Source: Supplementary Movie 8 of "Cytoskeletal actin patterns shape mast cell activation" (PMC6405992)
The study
The authors use high-resolution live microscopy to film cortical actin in rat basophilic leukemia (RBL-2H3) cells, a mast cell model, while the cells are activated through their IgE receptors by landing on glass coated with TNP-BSA and IgE.

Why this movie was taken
It is part of the work on which molecules accompany actin reorganization. It is a single-panel, two-colour zoom into a small region of the basal surface of one untreated cell, by extended TIRF-SIM, which images about the lowest 100 nm next to the glass with about 90 nm lateral resolution. Cyan is F-actin (Lifeact-citrine); magenta is the Arp2/3 actin-nucleating complex (its p16/ARPC5 subunit with a Halo-Tag and TMR dye). Where both signals are strong the merge looks pale blue to white. Frames are 2 s apart; the printed clock runs from 0 to 38 s and appears to count from the start of the clip, not from cell contact. Scale bar 2 µm.

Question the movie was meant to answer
How are Arp2/3 and F-actin distributed relative to each other in this region, and how does each change over time?

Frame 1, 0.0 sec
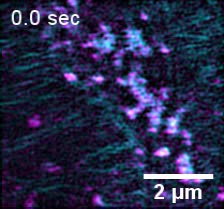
The basal cortex of this mast cell contains two actin architectures at once: sparse, roughly parallel linear fibres, and a broken band of dense patches where Arp2/3 and F-actin overlap. The cell is activated as antigen clusters its IgE-loaded FcεRI receptors. From other work, this signals through Syk and Rho-family GTPases to WASP/WAVE-family proteins, which switch on Arp2/3. Arp2/3 then starts daughter filaments from the sides of existing ones, building branched networks that later debranch and disassemble. The movie asks whether Arp2/3 and F-actin share the same places and rise and fall together.

Lifeact shows fine fibres flanking the band with little Arp2/3 along them, as expected for filaments that are bundled or formin-built, though Lifeact cannot identify the nucleator. In the band, patches from a few hundred nanometres to about a micrometre wide carry both signals, so they are probably branched networks. Their balance varies: two larger patches have F-actin-rich cores with Arp2/3 stronger at parts of their edges, while several compact puncta are rich in Arp2/3, some with little F-actin. These could be older and younger stages of assembly, or separate structures such as endocytic sites; one frame cannot give the order.

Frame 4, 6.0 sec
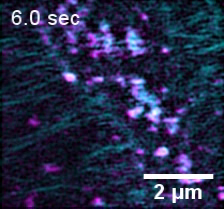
The branched patches turn over within seconds, while the linear fibres keep their direction. The clearest loss is in the patch at the band's lower end, which has lost about a third of its F-actin by 6 s but only about an eighth of its Arp2/3. That order fits branches leaving before the complex, because in vitro Arp2/3 usually stays on the mother filament after a branch detaches (PMC10816697). The small link between the upper patches and the band loses both signals.

In the larger upper patch nearer the isolated puncta, Arp2/3 rises by about a third along that flank while F-actin there stays low and the core thins, so assembly is probably restarting at the edge. Along the middle of the band, F-actin rises by about a quarter as Arp2/3 dips. Growing filaments suggest elongation rather than disassembly, and the dip rests on this one frame. At the band's side, an Arp2/3-rich spot gains F-actin beside it, which fits Arp2/3 arriving first.

Several compact puncta stay in place, and the outermost bright one becomes richer in F-actin. A new Arp2/3 punctum about 0.2 µm wide appears in the fibre field by 6 s without detectable F-actin. Fixed positions suggest locally anchored nucleation rather than part of a travelling front.

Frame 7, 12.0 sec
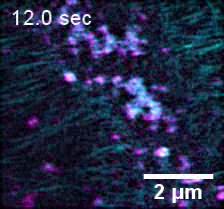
The branched network is being rebuilt and joined up, and F-actin now appears where Arp2/3 was enriched. The Arp2/3-rich flank of the upper patch fills with F-actin by about 10 s and joins its neighbours in an open mesh, supporting the earlier guess that assembly was restarting there. The spot beside the band also gains F-actin within about 4 s, leaving Arp2/3 stronger at its outer rim. Both fit Arp2/3 seeding branches that then elongate. Between this spot and the band, F-actin nearly encloses a small gap in an incomplete ring about 0.4 µm across. In HeLa cells, actin vortices of about 0.5 µm depend on Arp2/3 (PMC5316839), but no rotation shows here, so the match is only a guess.

Loss here mostly takes F-actin first. The neighbouring upper patch loses about a third of its F-actin core and much less Arp2/3, the small punctum next to it loses about 70% of its F-actin but 40% of its Arp2/3, and the band's lower end shrinks to Arp2/3-rich remnants. In the band's middle, Arp2/3 is back by 8 s, so its dip was brief. The new fibre-field punctum strengthens in Arp2/3 but still lacks F-actin. The linear fibres keep their direction.

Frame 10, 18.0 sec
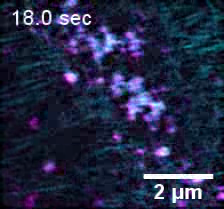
The branched network gains a new patch at a compact Arp2/3-rich punctum beside the band's upper end. Both signals begin to rise there at 16 s, and by 18 s the patch, with a second lobe on its lower side, covers more than twice the punctum's area. Branching from newly made filaments probably drives the spread, but the frames do not show whether the punctum seeded it or the nearby band extended into it, and an endocytic or adhesive origin stays possible. The signals rise together here. In other RBL-2H3 cells, Arp3 leads F-actin in cortical waves by only about 2 s (PMC11378572), so 2 s sampling could hide such a lead.

The new punctum in the fibre field behaves differently: its Arp2/3 has kept strengthening, yet F-actin first becomes clear only at 18 s, about 12 s after the complex appeared. Recruitment and activation may be separate steps there.

The lower rim of the band's gap becomes more balanced because Arp2/3 falls while F-actin holds to 16 s, then both decline. The neck above the gap thins. One upper patch extends a mixed projection, while its neighbour loses more F-actin by 14 s and retains Arp2/3-rich spots. The linear fibres keep their direction.

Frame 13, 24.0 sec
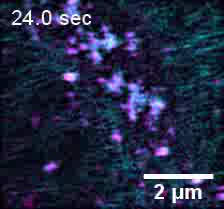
The branched network is now being remodelled more than extended, and the clearest assembly is at the compact punctum in the fibre field. Its F-actin roughly doubles from 18 to 24 s while its Arp2/3 rises by about half, so a long Arp2/3-only stage is followed by joint growth. Elsewhere, one endocytic pathway gathers Arp2/3 in an inactive state well before F-actin (PMC5943408), but nothing here identifies this site. A fainter punctum farther out loses about half its Arp2/3 without gaining F-actin, so arrival of the complex does not guarantee assembly.

The two lobes of the new patch merge, and by 24 s it reaches toward a neighbouring Arp2/3 punctum. The band's upper lobe loses much of both signals but rejoins the band through the thinned neck. The lower rim of the band's gap breaks down, F-actin somewhat faster than Arp2/3, while just above it the middle loses Arp2/3 faster than F-actin. Opposite orders of loss less than a micrometre apart suggest that debranching, filament disassembly and renewed nucleation are balanced locally.

The shrinking upper patch loses both signals. The bright punctum below the band loses about a quarter of its F-actin; its Arp2/3 is at the display ceiling and cannot be judged. Fibres beyond the band keep their direction, but compression now hides many on the other side.

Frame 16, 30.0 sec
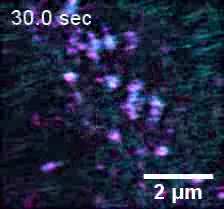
The branched network is contracting onto smaller cores and thinning at its links. The new patch beside the band loses its upper projection by 28 s and condenses to a compact core rich in both signals, while the neighbouring Arp2/3 punctum stays put without filling in. The bridge between the two F-actin-rich upper masses weakens by 30 s.

In the band, Arp2/3 strengthens modestly in the upper lobe by 26 s, and by 30 s the F-actin-rich middle has thinned by about a third. That middle had weakened in Arp2/3 first, so its later filament loss fits the complex being released before disassembly, though only at this site.

Assembly continues at the compact punctum in the fibre field, where F-actin rises by a further 40% as Arp2/3 levels off, as expected if filaments keep elongating on a site that has stopped recruiting much new complex. Below the isolated bright punctum, faint Arp2/3 spots present at 24 s gain a little F-actin by 28 s, possibly another instance of Arp2/3 first, though both signals are near background. Fibres beyond the band keep their direction, while those on the other side are too degraded by compression to follow.

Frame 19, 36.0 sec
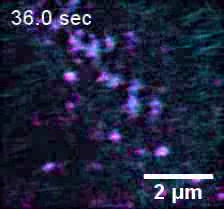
The branched network is in net retreat, although a few sites still gain. The bright area of the band shrinks by about 30% between 30 and 36 s, with Arp2/3 and F-actin falling by similar amounts. Fibres and the compact fibre-field punctum lose only about 15% of their F-actin, so bleaching or other general dimming probably explains part of the retreat but not all. The patch beside the band dims after 32 s in both signals alike, so it shows no order of loss.

The adjacent Arp2/3 punctum, which had not filled in, enlarges by 36 s and gains F-actin against this trend. Nucleation may be moving to that margin, but one patch dimming as its neighbour grows does not show that the two are coupled.

The two upper masses are joined by 34 s through a link on the side facing the band while their older bridge keeps fading. One mass then loses its F-actin-rich core, leaving a small Arp2/3-rich spot. Below the isolated punctum, most of the F-actin gained by 30 s is gone by 34 s while Arp2/3 remains, so that nucleation was brief or unproductive. Fibres beyond the band keep their direction.

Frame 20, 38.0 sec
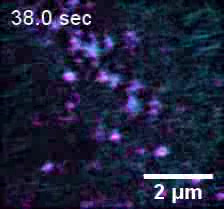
The branched network keeps shrinking in this last step, with local exceptions. Beside the band, the adjacent Arp2/3 punctum gains both Arp2/3 and F-actin while the ageing patch next to it dims further in both, in keeping with nucleation having moved to that margin. The band's middle loses more of its Arp2/3-rich lower end. In the upper mesh, the junction looks more F-actin-rich because Arp2/3 falls while F-actin holds, and the small Arp2/3-rich spot alongside does not recover its F-actin. A single 2 s step is close to flicker, so these are tentative.

The brightest compact puncta persist, as do the fibres beyond the band. Over the clip, Arp2/3 and F-actin share the patches but not the fibres, and most of their changes fall within the same 2 s frame. Arp2/3 clearly came before F-actin at a few sites, best at the compact punctum in the fibre field, where it led visible F-actin by about 12 s. Loss occurs in either order or in both together, probably reflecting local competition between renewed nucleation, branch loss and filament disassembly.

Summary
In this antigen-activated mast cell, the basal cortex keeps a rapidly remodelled actin network, rich in Arp2/3 and probably branched, among linear fibres with little Arp2/3. From other work, FcεRI signalling activates WASP/WAVE proteins and hence Arp2/3, which branches new filaments from existing ones. At 0 s the network forms a broken band and separate upper patches. By 12 s Arp2/3-rich flanks have gained F-actin, the upper patches have joined into a mesh, the band nearly encloses a small gap, and its lower end is dissolving, F-actin first. A new Arp2/3 punctum appears in the fibre field by 6 s and gains clear F-actin only from 18 s. Between 16 and 18 s a patch expands beside the band, condensing by 30 s. From 30 s the network retreats, except at a few sites, and by 38 s the band is shorter and fragmented. Fibres beyond the band keep their direction, but in the first 12 s the fibre pattern changes about as much as the patches do, so individual fibres are not clearly longer-lived. Bleaching, compression or movement out of the TIRF layer could contribute to the late dimming.

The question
The movie answers this partly. Distribution is clear: Arp2/3 and F-actin share dense patches, with local differences in balance, while linear fibres carry little detectable Arp2/3 (best at 0 and 12 s). In time, the two mostly change together within one 2 s frame, with no overall lead. In other RBL-2H3 cells Arp3 leads F-actin in cortical waves by about 2.3 s (PMC11378572), close to this sampling limit. Local exceptions have Arp2/3 first: by about 12 s at the fibre-field punctum (6 to 18 s), and by a few seconds at the upper flank (6 to 10 s). Loss has no fixed order: F-actin goes first in the band's lower end and an upper patch (0 to 14 s), Arp2/3 weakens first in the band's middle (18 to 24 s), and both fall together in the patch beside the band (32 to 38 s). A merged display, saturated bright puncta and one region limit the timing.

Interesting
1. Arp2/3 puncta can wait without F-actin. One gained F-actin about 12 s after it appeared, while another faded without any. Two bright puncta persist from 0 to 38 s. Another movie of the study shows many Arp2/3 puncta where F-actin is nearly absent. Confidence is moderate for the delay, as faint F-actin could be missed, and low for site identity. Co-image clathrin, PICK1, N-WASP and FcεRI.

2. Assembly may pass between neighbouring sites: the patch that expanded at 16 to 18 s dims after 32 s as the adjacent punctum enlarges. RBL-2H3 cells have waves made of fixed Arp2/3 puncta that assemble and disassemble out of step (PMC11378572), so local excitability is plausible. Confidence is low from one example. Image active Cdc42 and N-WASP, and test whether handovers recur beyond chance.

3. Opposite orders of loss occur less than a micrometre apart near 24 s. In vitro, Arp2/3 usually stays on the mother filament after a branch detaches and can regrow one, unless GMF prevents it (PMC10816697), so F-actin-first and Arp2/3-first loss could reflect different local disassembly factors. Confidence is moderate for the pattern, low for the cause. Image GMF, cofilin and coronin faster, and add CK-666 to block new branching.

